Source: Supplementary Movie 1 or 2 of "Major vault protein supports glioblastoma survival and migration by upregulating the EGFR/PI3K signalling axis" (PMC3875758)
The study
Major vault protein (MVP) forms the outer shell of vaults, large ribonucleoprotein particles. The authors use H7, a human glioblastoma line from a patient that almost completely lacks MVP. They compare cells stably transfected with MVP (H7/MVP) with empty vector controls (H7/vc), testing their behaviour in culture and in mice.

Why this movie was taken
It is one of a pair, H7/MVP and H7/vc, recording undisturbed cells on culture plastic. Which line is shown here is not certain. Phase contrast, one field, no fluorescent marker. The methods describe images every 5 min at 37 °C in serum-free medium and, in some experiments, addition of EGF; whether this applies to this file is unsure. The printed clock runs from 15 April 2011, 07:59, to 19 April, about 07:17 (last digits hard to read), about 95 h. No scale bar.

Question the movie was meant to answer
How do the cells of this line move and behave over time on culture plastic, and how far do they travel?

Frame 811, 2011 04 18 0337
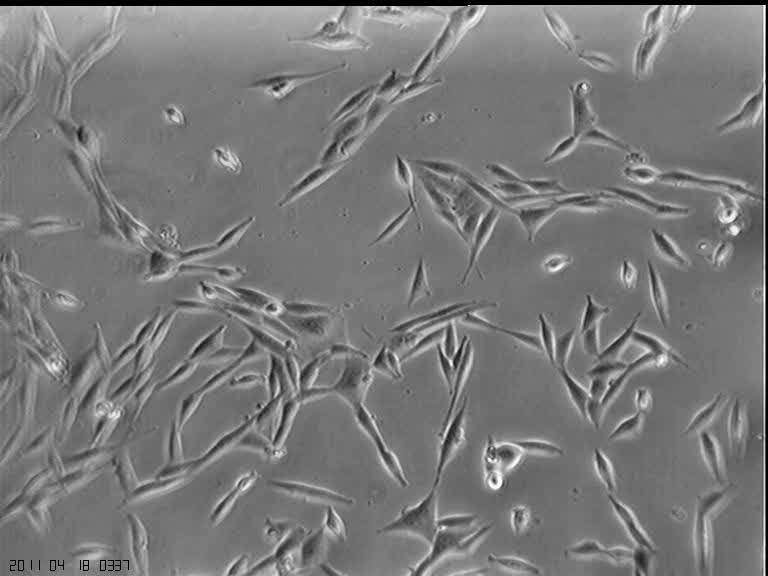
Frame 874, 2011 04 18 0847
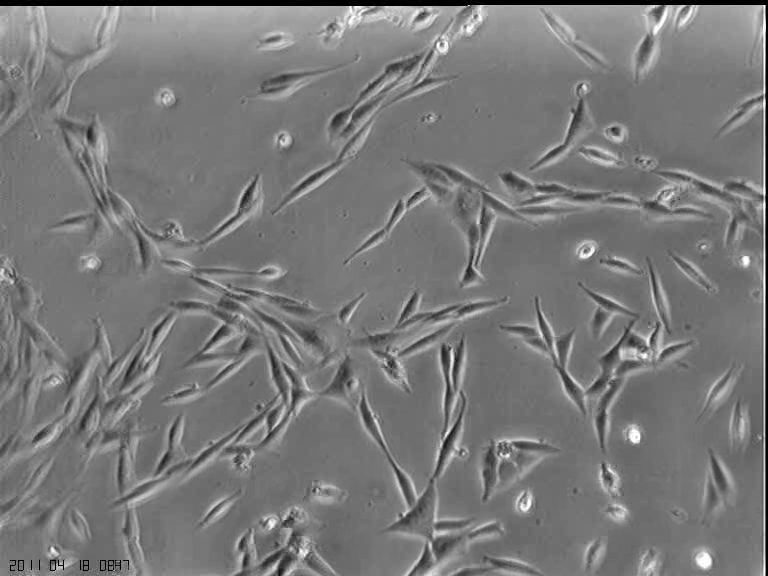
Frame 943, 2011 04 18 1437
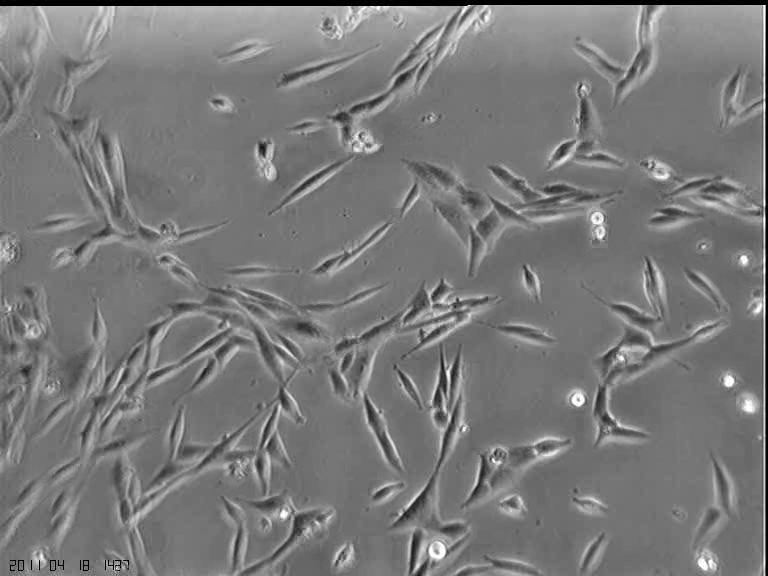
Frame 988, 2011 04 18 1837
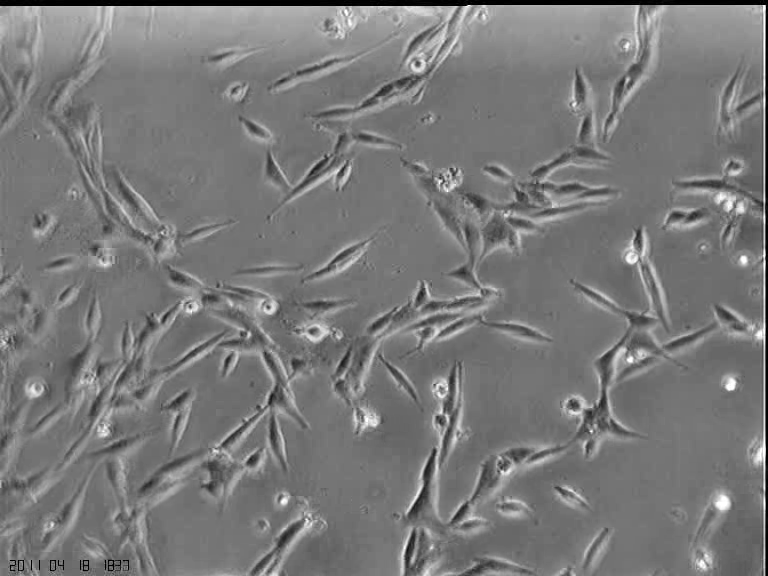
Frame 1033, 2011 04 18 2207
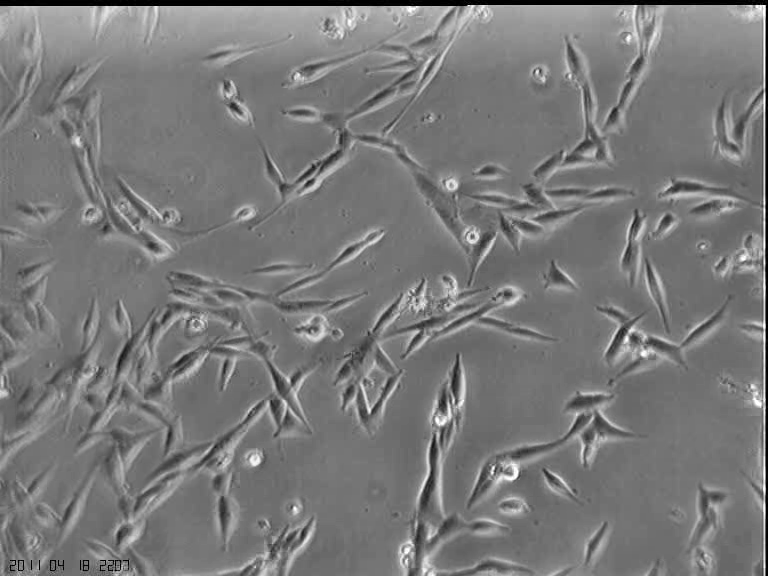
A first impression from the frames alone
A thin filament stays where a cell's tail had been, and a later cell arm lies on the same line. At frames 811 and 817 the V-arm cell has a fine tail pointing away from the group. From about frame 882 to 988 a short, straight, thin line is visible in nearly the same place and direction, although the cells beside it have changed shape. At frame 1013 a thick cell arm lies along about that line. Migrating cells are known to leave retraction fibres and migration tracks that other cells can contact or follow. If the filament is such a trace, it lasted for hours and may have guided a later protrusion. That would be a direct candidate for the deposited-trail explanation of the chains, which the notes offer only in general terms. The identity of the line and the link between tail and later arm are inferred from sampled frames.

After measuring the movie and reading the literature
A thin line is probably a cell's tail
In one glioblastoma cell group, a thin line left on the dish and a thick arm seen hours later end at the same point, most likely because one cell kept its stretched tail stuck there for about 34 hours, although its link to the cell was hidden for part of that time.

The first reader saw a fine line beside the right-hand cell group, where a cell tail had been, and later a thick arm on the same line. All three are in the pixels. The question is whether the line is an abandoned trace that guided a later cell, or one cell's tail throughout. This is a single event.

Two things limit the answer. No link between line and cell can be measured at frames 861-979, because a crossing cell's bright halo covers the base. And a test that first seemed to favour a living tether failed: the whole visible line appears to turn about its tip, but its outer part shows no steady turn.

What remains favours a tail. A cell's outer end settles near x=687, y=367 by about frame 667. A dark point is then found there until frame 1077, about 34 hours, clearly above blank plastic in every bin from 801 to 1080, though it sinks to blank level briefly at 761-780. The later arm ends within 2-3 pixels of the same point. A dark 'roof' cell stays near the back-projected line. Once the neighbours move off, the line is unbroken into that cell at 981-1015, and it thickens from the cell outward. The point is lost when the cell there rounds up.

Other tails give mixed support. In s006 one labelled process thins until its middle almost vanishes, then refills, so a gap in brightness does not prove detachment. In s005 a beaded tail persists without refilling, and in s004 a tail is pulled in. A second tail in the same group keeps a nearly fixed tip but never becomes a broad arm. That is 2 of 5 tails followed with the thin-then-broad cycle, chosen by eye.

I put the same-cell tail at about 70% and a detached fibre or deposited track at about 18%. The cause of thinning and refilling, and the adhesive nature of the anchor, are untested.

The source paper uses these movies for distance only. Its Figure S6 shows thin processes in fixed cells without comment. Respreading along tip-anchored retraction fibres after mitosis is described in PMC7614879, and return to self-laid footprints in PMC8257581. What is left is one unusually long-lived tail anchor in one glioblastoma cell, not evidence that trails build the cell chains.

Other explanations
1) Detached retraction fibre or deposited track re-used later (the first reader's idea), about 18%. For: no link is measurable at 861-979, long life, shared end point, no steady swivel in the outer part. Against: roof body on the line, later unbroken line, outward thickening, loss at rounding. 2) Live process of another group cell passing under the neighbour, about 9%. For: cells cross at 841-863. Against: the roof body can be followed by eye. 3) Inert debris, scratch or compression artefact, about 3%. For: compression blocks and a weak interval at 761-780. Against: contrast above blanks in every bin 801-1080, starts as a tail, ends at rounding. 4) Chance overlap of an arm with an old line: end points agree within 2-3 px; no randomised-line test was run, and one event could not give a useful one.

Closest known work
Nearest opened: PMC7614879, which states that daughter cells respread along retraction fibres tethered at their tips, a memory of interphase shape. Same: refilling along a tip-anchored fibre. Differs: after mitosis; here in a cell that has not rounded. At the later rounding here the old tip is not re-used by the end of the movie. Also opened: PMC8257581, MDCK cells that leave long-lived footprints with fibronectin and laminin and return within them. Same: return to occupied ground. Differs: tested with new cells on cell-free conditioned lines; here attachment was probably never lost. Abstract only: PMC3522597 (elongated tails in CD82 cells), PMC9786993 (retraction fibres left behind cells). Left as new: only the long duration, about 34 h, in one glioblastoma cell.

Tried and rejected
Swivel as proof of a tether: positive on the whole segment, not reproduced in the outer 9 px, and flattening the background shrank the fall after crossing (23-25 deg instead of 22-23); halo bias or bending is possible, so dropped. Continuity under the halo: negative at some positions in five windows. Kymograph: halos cover the base, uninformative there. Free ridge search locked onto cell edges and was replaced. Local drift marker lost at 1011-1060. Early tip contrast falls to blank level at 761-780. Box counts in s006 used a fixed line that the process did not follow; its frames are used instead. s004 tail: no re-use. s005 tail: no refilling. No blind or complete count of tails was made.

